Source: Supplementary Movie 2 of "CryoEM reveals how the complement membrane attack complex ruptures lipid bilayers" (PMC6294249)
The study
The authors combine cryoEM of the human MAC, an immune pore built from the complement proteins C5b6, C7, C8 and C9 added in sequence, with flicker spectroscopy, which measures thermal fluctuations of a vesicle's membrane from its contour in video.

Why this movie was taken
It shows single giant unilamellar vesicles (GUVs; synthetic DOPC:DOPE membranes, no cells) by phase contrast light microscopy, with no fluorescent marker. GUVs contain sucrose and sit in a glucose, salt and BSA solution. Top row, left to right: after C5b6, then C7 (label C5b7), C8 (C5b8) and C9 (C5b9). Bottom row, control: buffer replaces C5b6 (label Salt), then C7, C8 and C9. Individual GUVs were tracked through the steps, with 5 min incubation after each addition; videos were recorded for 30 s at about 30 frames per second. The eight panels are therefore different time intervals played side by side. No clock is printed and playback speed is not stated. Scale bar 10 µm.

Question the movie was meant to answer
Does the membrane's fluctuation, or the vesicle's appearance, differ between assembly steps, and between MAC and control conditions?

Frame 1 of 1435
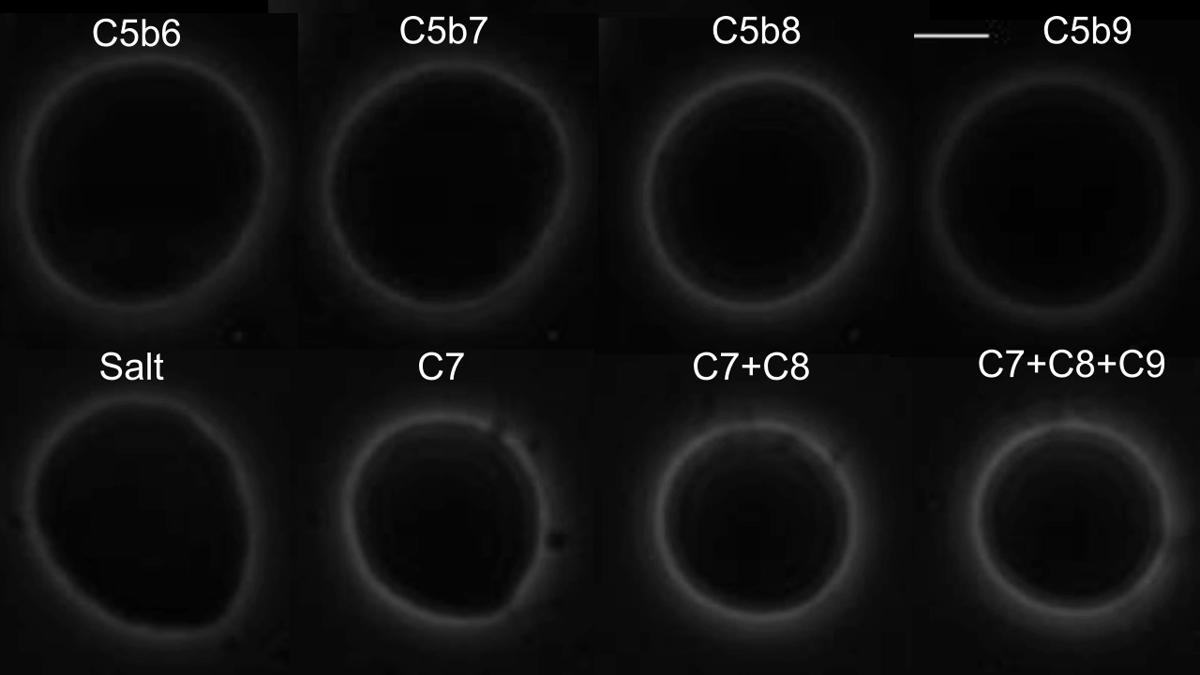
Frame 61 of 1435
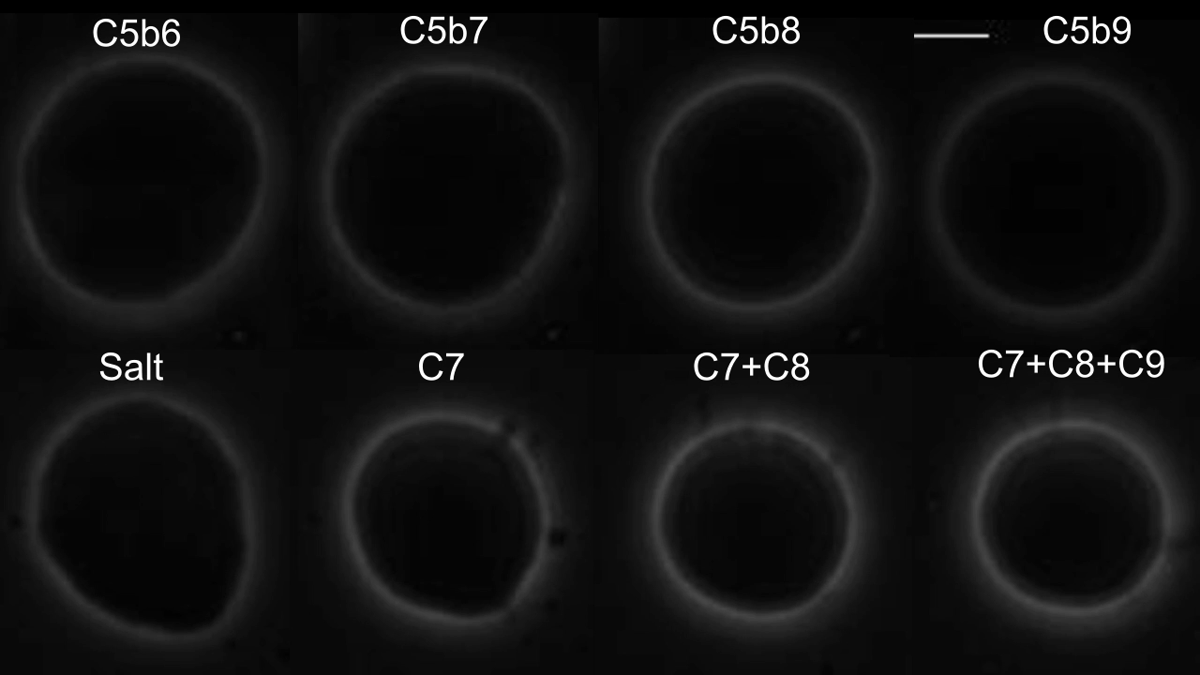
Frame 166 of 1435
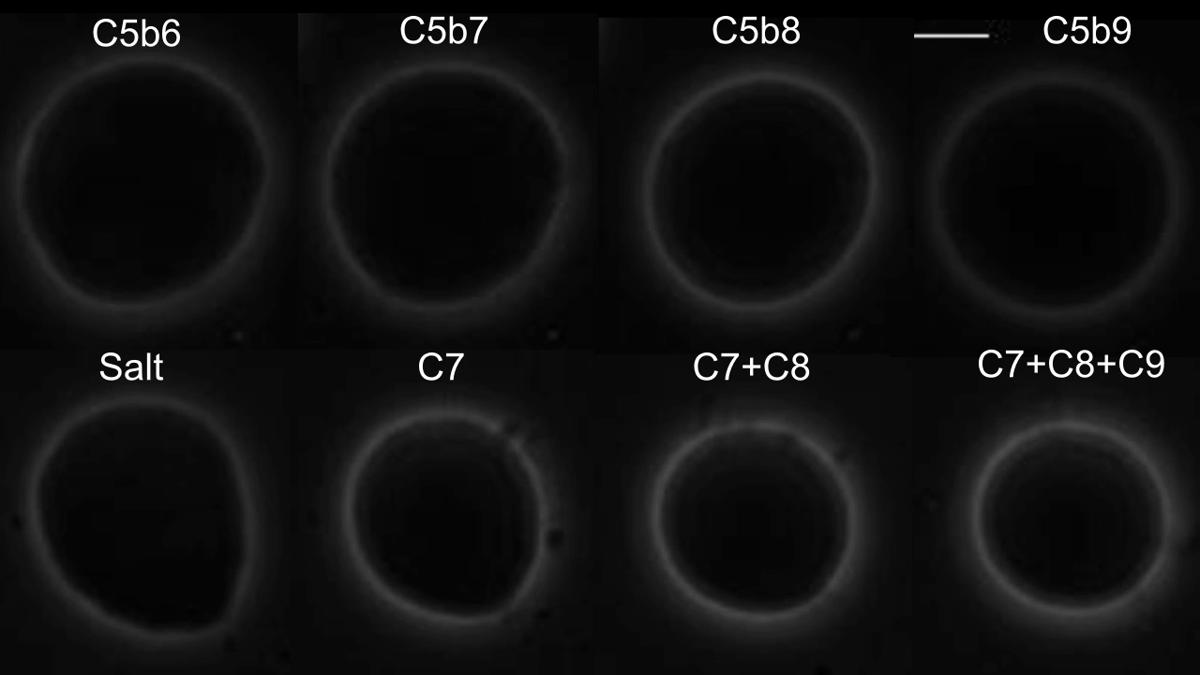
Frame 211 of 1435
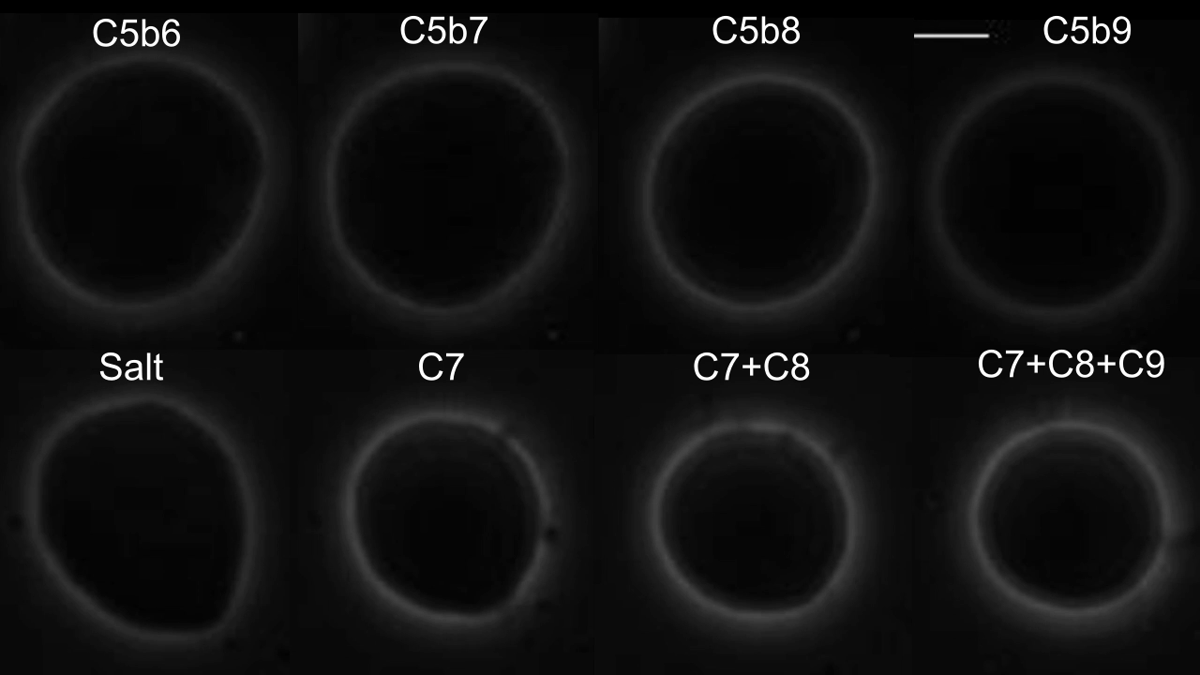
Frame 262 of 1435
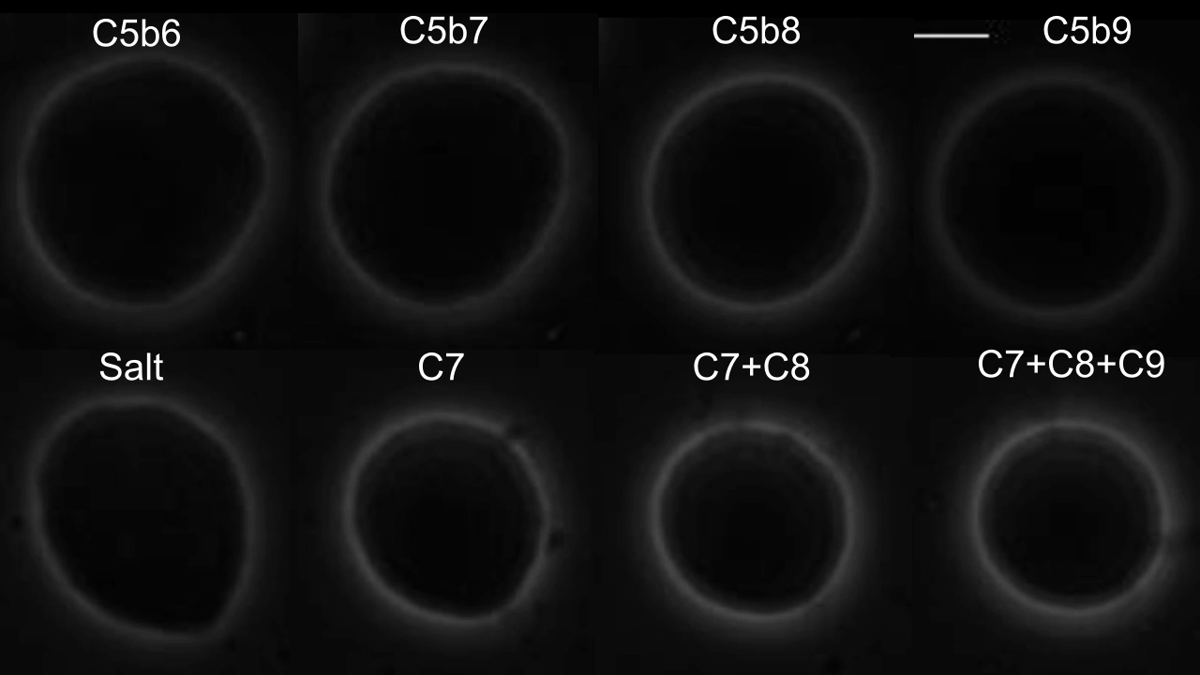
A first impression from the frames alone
Flicker falls at a different step in the MAC row than in the control row. Seen (measured in my notes): the MAC row stays mobile through C7 (0.7, then 0.9% of radius) and drops about threefold at C8 (0.3, then 0.2%). The control drops mostly between salt and C7 (1.5 to 0.7%), then gently (0.56, 0.44%). C5b8 and C5b9 are below their controls in every interval and in absolute size. Established: C8 is the first component to cross the bilayer. Inference: the drop coincides with membrane crossing rather than with C9 ring completion. One vesicle per row leaves tension, vesicle history and focus as rivals.

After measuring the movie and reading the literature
Membrane flicker drops when C8 joins complement pore
In this movie the one complement-treated vesicle stops wobbling when the C8 protein is added, which the authors report themselves, but the one control vesicle also calms and shrinks step by step although the paper says controls stay constant.

A slack membrane flickers; a stiff or taut one does not. The movie asks which complement protein changes that, and shows one vesicle given the full sequence and one in which buffer replaced C5b6. What could not be tested comes first: no C8 that binds without inserting, no buffer-only injections, no second treated vesicle. Cause and mechanism therefore stay open.

The reader's measurements largely hold. Tracked over 353 distinct frames with labels masked, the treated vesicle moves by 0.80% of its radius after C5b6, 0.96% after C7, 0.33% after C8 and 0.32% after C9. The control goes 1.66, 0.83, 0.63, 0.49%. The largest fall is at C8 in one row and at C7 in the other, and the order within each row holds in all three thirds. Injected distortions of known size were recovered. A further fall at C9 is not shown: that panel is dim, an unmoving image of it reads 0.23%, and only its slowest modes drop.

The main half is the paper's own result. The text reports the drop on C8 binding, citing this movie. In its scatter I count 18 of 18 vesicles falling at C8, against 5 of 15 controls. That C8 enters the bilayer first is known; that crossing causes the calming is inference.

Two things differ from the text. First, the paper says control amplitude stays constant, yet the control shown falls more than threefold, loses 31% of its projected area and rounds up. The scatter holds points with similar ratios, and 9 of 15 controls end below their C7 value, so it is within the published spread but a poor example of a constant control.

Second, the treated vesicle's slow modes lose about 90% of their variance at C8 and faster ones about 75%. With the noise floor left free, a change in tension alone fits better than a change in bending modulus alone in 60 of 60 bootstraps, though a smaller bending change alongside it is not excluded. The paper stresses bending, which rises across its vesicles, but its own Supplementary Fig. 7a shows about 4 of 10 vesicles with raised tension. The same tension-like change appears in the control without C5b6, so it need not come from C8.

This is a caution about one vesicle per row, not a refutation. No other movie shows vesicles. Following many vesicles through buffer-only injections, fitting tension and bending together, would decide it.

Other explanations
1. Loss of slack area with time or injection as a contributor to the MAC-row drop (35%). For: the control does this without C5b6, the MAC vesicle's area also falls 10% at C8, and the fits favour tension. Against: the control falls only 1.3-fold at the matching step, and 10 of 15 paper controls do not fall there (my count).
2. Bending stiffening alone in this vesicle (10%). For: the paper's bending modulus rises at C8 across vesicles (P<0.001; by my reading about 8 of 10 points above zero). Against: slow modes are hit hardest even after floor subtraction (variance ratio 0.08-0.09 in modes 2-6, 0.14-0.20 in modes 14-16), and 60 of 60 bootstraps favour tension. This speaks to one vesicle only.
3. Focus or contrast artefact at C8 (under 5%). Against: the C5b8 rim is brighter than C5b7's (45 against 37 grey levels, a check, panels not label-contaminated) and injected motion is recovered. It does limit C5b9.
4. Compression or repeated frames (under 5%). Against: repeats were dropped.
5. Drop at a random step in each vesicle (10%). Against for C8: 18 of 18 in Fig. 4b. Likely for the control's salt-to-C7 fall.

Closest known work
Nearest: PMC6294249 (source, opened): same system, same drop at C8. Left as new: only that the control in this movie declines and shrinks against the text's description, and that this MAC vesicle's spectrum looks led by tension.
PMC3021121 (opened): C8 first to penetrate the bilayer; no mechanics.
PMC5483522 (opened): review, C8alpha first to penetrate; no fluctuation data in the passages read.
PMC6502846 (opened): AFM kinetics, first C9 insertion rate-limiting; same sequence, no vesicle mechanics in the passages found.
PMC8456183 (opened): the inserted transporter LacY stiffens vesicles; different protein.
PMC5314686 (not opened, abstract opening only): simulations in which integral proteins alter membrane stiffness.

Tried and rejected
First contour passes used labels as edges in C5b6, salt and C7; redone with labels masked (overlay checked). The inner-gradient edge gave the same order up to C5b8 but failed on the dim C5b9 panel (0.81%). Free fits of bending modulus to C5b8 and C5b9 were rejected as undetermined. The one-frame-lag covariance was not used to separate tension from bending, because relaxation speed and persistent compression noise both enter it. My earlier statement that the ranking holds in every third is narrowed to within each row: C5b6 and C7 swap order between rows. A check failed on memory.

